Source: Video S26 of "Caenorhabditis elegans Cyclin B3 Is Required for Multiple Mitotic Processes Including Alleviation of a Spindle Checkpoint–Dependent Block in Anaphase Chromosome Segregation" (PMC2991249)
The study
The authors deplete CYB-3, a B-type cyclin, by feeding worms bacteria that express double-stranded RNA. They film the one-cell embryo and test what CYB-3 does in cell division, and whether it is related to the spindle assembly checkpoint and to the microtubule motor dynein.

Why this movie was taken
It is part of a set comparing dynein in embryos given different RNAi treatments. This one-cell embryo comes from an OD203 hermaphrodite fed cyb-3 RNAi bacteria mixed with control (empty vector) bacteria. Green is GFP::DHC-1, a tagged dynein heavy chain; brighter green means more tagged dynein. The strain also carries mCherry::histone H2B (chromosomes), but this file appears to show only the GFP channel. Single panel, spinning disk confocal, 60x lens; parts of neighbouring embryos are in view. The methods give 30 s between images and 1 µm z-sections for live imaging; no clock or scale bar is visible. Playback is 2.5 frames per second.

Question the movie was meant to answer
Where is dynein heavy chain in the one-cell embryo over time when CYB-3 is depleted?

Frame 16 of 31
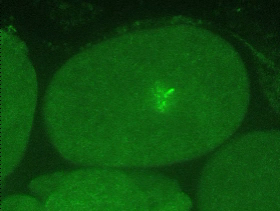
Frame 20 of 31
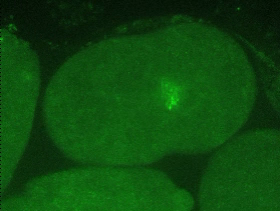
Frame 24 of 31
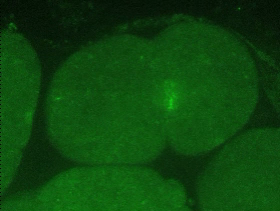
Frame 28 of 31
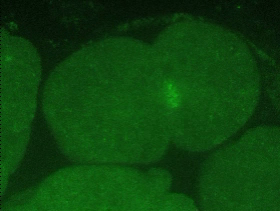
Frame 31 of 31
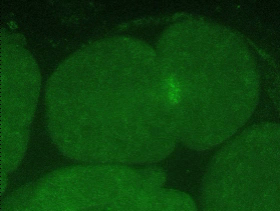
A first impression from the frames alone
Cortex furrows for about 6 min beside one undivided chromosome mass that keeps its kinetochore-like dynein. Seen: both flanks indent from about frames 19-20, yet GFP::DHC-1 stays on one crosswise band to frame 31. It forms no poleward sets and no dynein-excluding nuclei return. Established: furrowing normally follows anaphase and a fall in CDK-1 activity, and kinetochore dynein normally falls at that time. Inference: mitotic exit may be partial, with the cytoplasm and cortex responding while sister separation and kinetochore dynein release stay blocked. Alternatively, the cortex may become contractile without true exit.

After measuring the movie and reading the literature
Embryo pinches in two without separating its chromosomes
A worm embryo lacking cyclin B3 begins to pinch in two while its chromosomes stay in one unseparated block still carrying the motor dynein, a mismatch between furrow and chromosomes that the authors themselves reported and discussed.

Normally a worm zygote separates its sister chromosomes as it starts to pinch in two, and dynein leaves the kinetochores at about that time. The first reader noticed that this cyclin B3-depleted embryo pinches while its chromosomes stay together and still carry dynein.

What cannot be tested comes first. No movie here reports CDK or APC/C activity, so partial mitotic exit remains an inference, and only one embryo shows dynein and furrow together.

The observation holds. Both flanks indent from frames 18-20. The upper notch deepens from about 3 to 23 pixels and the neck narrows by about a third without closing. The paired two-colour movie of the same embryo shows one condensed plate in all frames from 12 to 31. Dynein on the plate, relative to cytoplasm, averages 1.78 before furrowing and 1.73 during it. Against this, absolute signal and bright area both fall, largely with overall dimming, and the ratio is noisy in the colour merge. When MDF-1 is removed as well, the ratio drops from about 1.5 to 1.0 just before two sets appear. A slight notch there precedes visible separation by about one frame, so the unusual feature is the long duration. In control S20 the chromosomal signal breaks up around furrow onset, without a histone channel. The plate sits at or near the tilted cleavage line rather than clearly beside it.

Furrowing beside an undivided mass occurs in 3 of 3 cyclin B3-depleted embryos viewed. In one, S8, the centrosomes also fall apart and new foci form. This fits a cell whose cytoplasm and cortex move on while its chromosomes do not. Contractility without real exit is less likely but not excluded.

The source paper already reports it. Its text says ingression occurred while chromosomes remained condensed and aligned, and that lack of segregation does not stop other cell cycle events. Figure 5C shows dynein on chromosomes to eight minutes after nuclear envelope breakdown, with the cortex cropped out. Figure S6 shows dynactin on a plate labelled post-metaphase. The Discussion treats the uncoupling as a puzzle. A later study reports fly cells depleted of Cyclin B3 dividing through unsegregated chromosomes.

What is left as new is a small measurement in one embryo. A weak lead is slow ingression: 3 of 3 depleted embryos take five minutes or more, against about two in one doubly depleted embryo. No control was followed to closure. The phenotype is real and already published.

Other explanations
1. The cortex becomes contractile without mitotic exit (about 15%). For: chromosomes stay condensed and no nuclei reform. Against: two-sided, roughly equatorial, persistent furrow; centrosome breakdown in S8 (1 embryo) and in the paper's text. Not excluded for the S26 embryo, which has no tubulin marker; the deciding CDK reporter is missing. 
2. Pseudocleavage or squeezing by neighbours (about 2%). For: one neighbour touches the lower flank. Against: onset about 5 min after nuclear envelope breakdown (about frame 9), on both flanks, including the free one. 
3. Sisters separated out of plane (about 2%). For: single view, no stack. Against: one H2B plate in 20 of 20 frames 12-31, no second mass. 
4. Apparent dynein retention is display scaling or H2B bleed-through (about 1%). For: compressed 8-bit video; noisy ratio in the colour merge. Against: the GFP-only file has the signal; it is absent on bright H2B in S29 from frame 25.

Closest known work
Nearest: PMC2991249 (source, opened). Same furrow without segregation, same dynein retention; differs only in not describing both together in one embryo. What is left as new is a measurement (dynein ratio 1.78 to 1.73 across furrow onset, one embryo), not a new phenomenon. 
Next: PMC7660922 (opened at search-word passages): Drosophila D-Mel cells depleted of Cyclin B3 sometimes undergo cytokinesis through unsegregated chromosomes, with cyclin B kept on chromosomes and centrosomes. Same split; differs in organism, no dynein marker, and it favours APC/C activation. 
PMC3411242 (opened, a check, few matching passages): worm CYB-3 dosage and anaphase timing; no furrow passage retrieved. 
PMC4171520 (opened): protease-dead separase in worm embryos, found at the furrow; no dynein. 
PMC5818066 (not opened, abstract only): kinetochore dynein recruitment in worm zygotes.

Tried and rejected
First embryo segmentation merged the zygote with neighbours; its area and solidity values were discarded. Automatic lower-edge indentation leaked into the neighbour and was replaced by fixed-column edge positions. A constant clock from nuclear envelope breakdown to furrow onset was rejected: by eye about 5 min in S26, about 5 in S29, 7-8 in S6, 9-10 in S8. The S27 colour-merge green ratio (1.10-1.66) was set aside as noisy in favour of the GFP-only file, but is reported. 'Absent in two of two comparison embryos' was narrowed because S20 has no histone channel and S29 shows a brief notch before visible separation.

